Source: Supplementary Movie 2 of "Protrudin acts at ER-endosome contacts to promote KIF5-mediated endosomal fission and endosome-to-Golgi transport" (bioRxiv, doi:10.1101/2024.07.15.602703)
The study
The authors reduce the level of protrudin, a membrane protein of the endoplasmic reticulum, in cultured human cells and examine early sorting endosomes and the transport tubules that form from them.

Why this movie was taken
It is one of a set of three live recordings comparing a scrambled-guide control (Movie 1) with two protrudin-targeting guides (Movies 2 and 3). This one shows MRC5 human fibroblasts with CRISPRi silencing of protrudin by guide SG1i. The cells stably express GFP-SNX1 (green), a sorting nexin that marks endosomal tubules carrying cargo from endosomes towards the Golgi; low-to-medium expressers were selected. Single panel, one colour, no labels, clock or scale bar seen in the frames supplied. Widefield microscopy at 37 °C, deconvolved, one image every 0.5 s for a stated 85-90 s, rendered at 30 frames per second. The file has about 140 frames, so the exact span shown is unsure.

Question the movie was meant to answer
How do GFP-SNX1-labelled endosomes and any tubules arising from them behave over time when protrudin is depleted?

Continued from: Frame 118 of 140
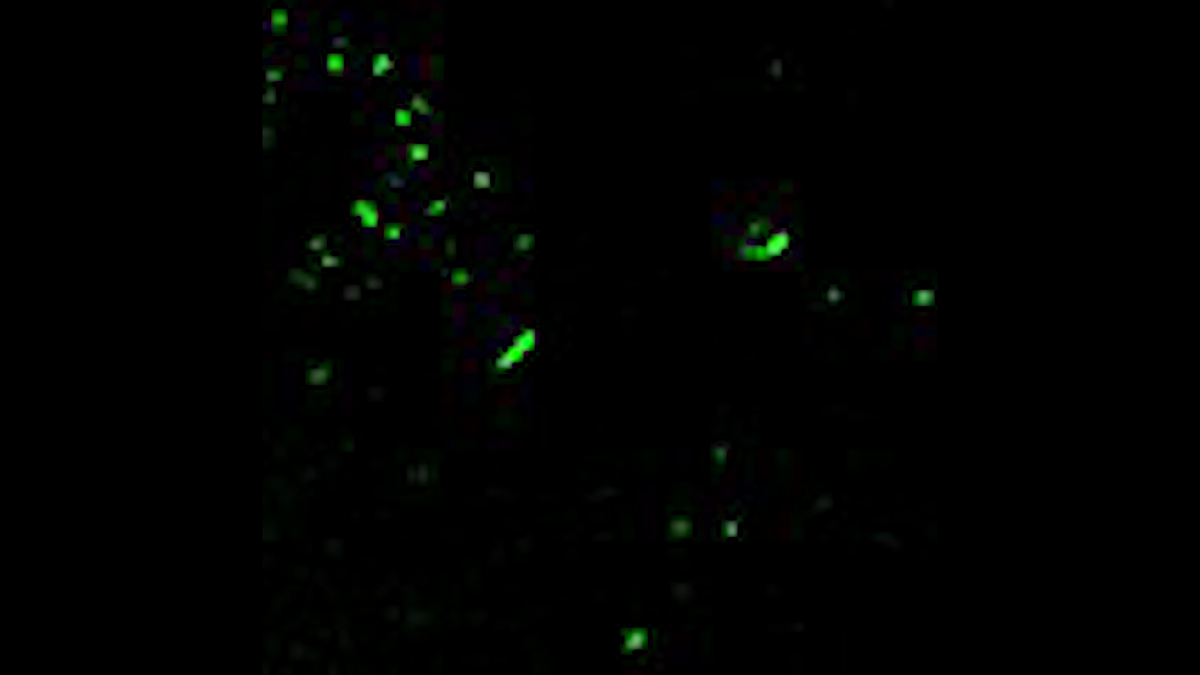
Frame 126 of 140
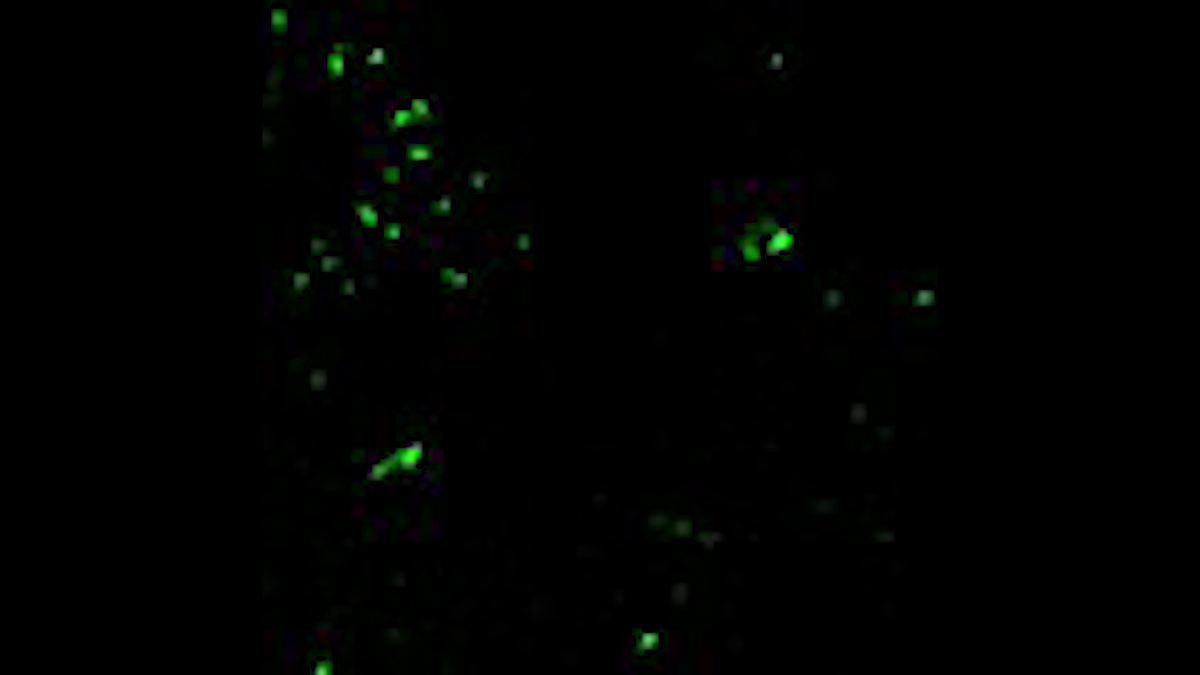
The freed SNX1 carrier makes a sustained run away from its parent, then slows and stalls. It travels lengthwise along its new, steeper heading, fastest over the first half as a slim, evenly coated rod. This supports motors having re-engaged a microtubule, though a turn through the focal plane could still have contributed to its earlier shape change. As it slows, the carrier shortens and thickens; a dimmer, narrower front then reaches out at a shallower angle, while brighter coated membrane stays behind as a bulb. By the last step it has almost stopped. Motors at the front probably followed a different or curving track while the bulkier rear lagged or remained tethered. A brief side prong at the rear vanishes by the last frame, so I would not call branching.

The parent's SNX1 ring refills, then turns patchy again, with no clear new tubule. Well below it, a small endosome descends in steps toward two others and dims as they come to lie in a row, without clear fusion.

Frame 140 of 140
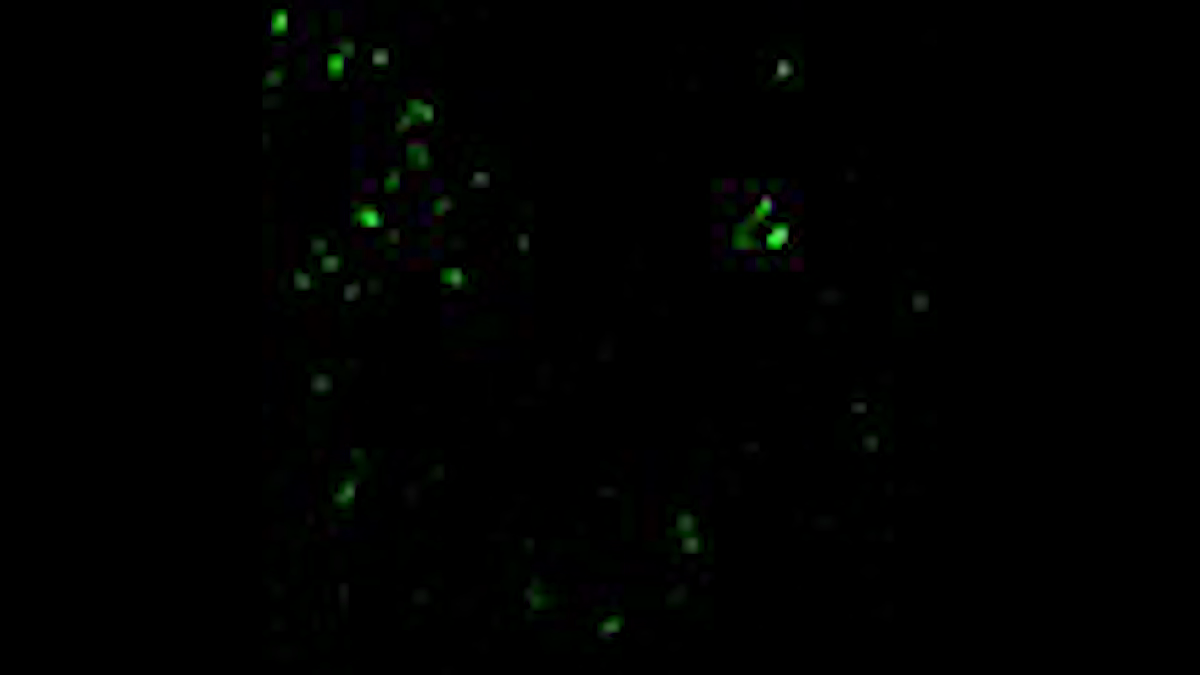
The freed SNX1 carrier appears to divide. Its rear bulb first draws out into a rod roughly twice as long and fainter, as if motors pull a reserve of coated membrane forward. It then runs on with a bright front and a fainter trailing part, fading almost to background before breaking into separate spots. The leading spot moves away toward the field's edge and fades there, while the rear piece gathers into a short rod, brightens briefly, then dims and backs up slightly. The widening gap favours a second fission, perhaps by opposing pulls along the carrier. Because the signal fades and partly returns around the break, a dip out of focus could hide a connection, or an endosome entering at the edge could mimic the front piece.

The parent's SNX1 ring closes again, then a short projection rises from its rim and persists over the last five frames, on a different side from the lost tubule. It could be a new tubule starting, a small endosome touching the rim or another rim fluctuation. Of the three endosomes lying in a row, one first moves off, so they had not fused; it then returns and only two spots remain at the end, from overlap, fusion or loss of focus.

Protrudin-depleted endosomes therefore still grow, cut and transport tubules here; only the control can show whether this long attachment is abnormal.

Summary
SNX1 coats and helps shape endosomal membrane into tubules. In other work, motors pull these along microtubules, and ER contacts, protrudin's likely site of action, help cut them free. At 0.5 s per frame (about 0.6 s if the stated duration holds), one large endosome shows most of this cycle. It loses the tip of its extension within 2 s, regrows a tubule from the same side by about 9 s (frame 18), pauses, then extends it in bursts from about 14-16 s, making it about six times longer by about 29 s (frame 59) and longest near 44 s (frame 89). As the tubule grows, the body loses most of its SNX1 signal. The tubule recoils near 45 s, partly re-extends along a slightly steeper line, and recoils again, further, after about 50 s. Near 55 s (frames 109-110) the neck breaks. The freed carrier compacts, stretches out along a new direction, runs, and appears to divide by about 70 s (frame 140). The parent endosome then raises a short new projection. Meanwhile most endosomes jiggle, while a few make brief directed runs, probably on microtubules.

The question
With protrudin depleted, most SNX1 endosomes in view stay compact. One grows a long tubule that remains attached through pauses and two recoils for roughly 50 s, then breaks near its base (attached at frames 22 and 59; separating at about 109-112). Growth, transport and scission therefore all persist in this cell, while the long attachment fits slowed rather than abolished fission. In the companion recordings, the clearest extension in the control cell stays short and separates after about 10 s, whereas the second guide gives a tubule that grows still longer, stays for about 20 s and then collapses toward its endosome. In these fibroblasts, loss of spastin likewise prolongs SNX1 tubules, with fewer breaks at the base and more collapses (PMC5412567). The movie answers clearly how this one tubule behaves, but only partly how endosomes behave in general. With one cell per condition, it cannot show that protrudin loss caused the persistence: that needs tubule lifetimes and fates from many cells.

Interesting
First, SNX1 signal moved between body and tubule. The body faded to about a fifth as the tubule grew (frames 30-85), far more than its neighbours, and nearly doubled on the second recoil (frames 100-103). Coated membrane probably passes both ways; saturated display and focus make the amounts rough. The recoils (by frame 91 and just after frame 100) stopped at different lengths, so motors losing grip under tension explains them better than a fixed stop. I am fairly confident of the recoils, less of the cause. Imaging microtubules and a membrane marker while acutely inhibiting dynein or kinesin would test it.

Second, the neck faded and refilled repeatedly (near frames 32 and 83) before finally parting. These could be failed fission attempts, thin SNX1 coverage or focus changes; my confidence is low. Fast volumetric imaging with a membrane marker, the ER and spastin would show whether ER contacts coincide with each fading, and re-expressing protrudin would test its role.

Third, the released carrier compacted, stretched along a new heading, then seemed to divide (frames 112-140). Shape change is well supported, though tilting could contribute; division is only likely, because the signal almost vanished around the break. Opposing motors might split it. Labelled cargo, photoactivated carriers and three-dimensional tracking would distinguish division from a passing endosome.

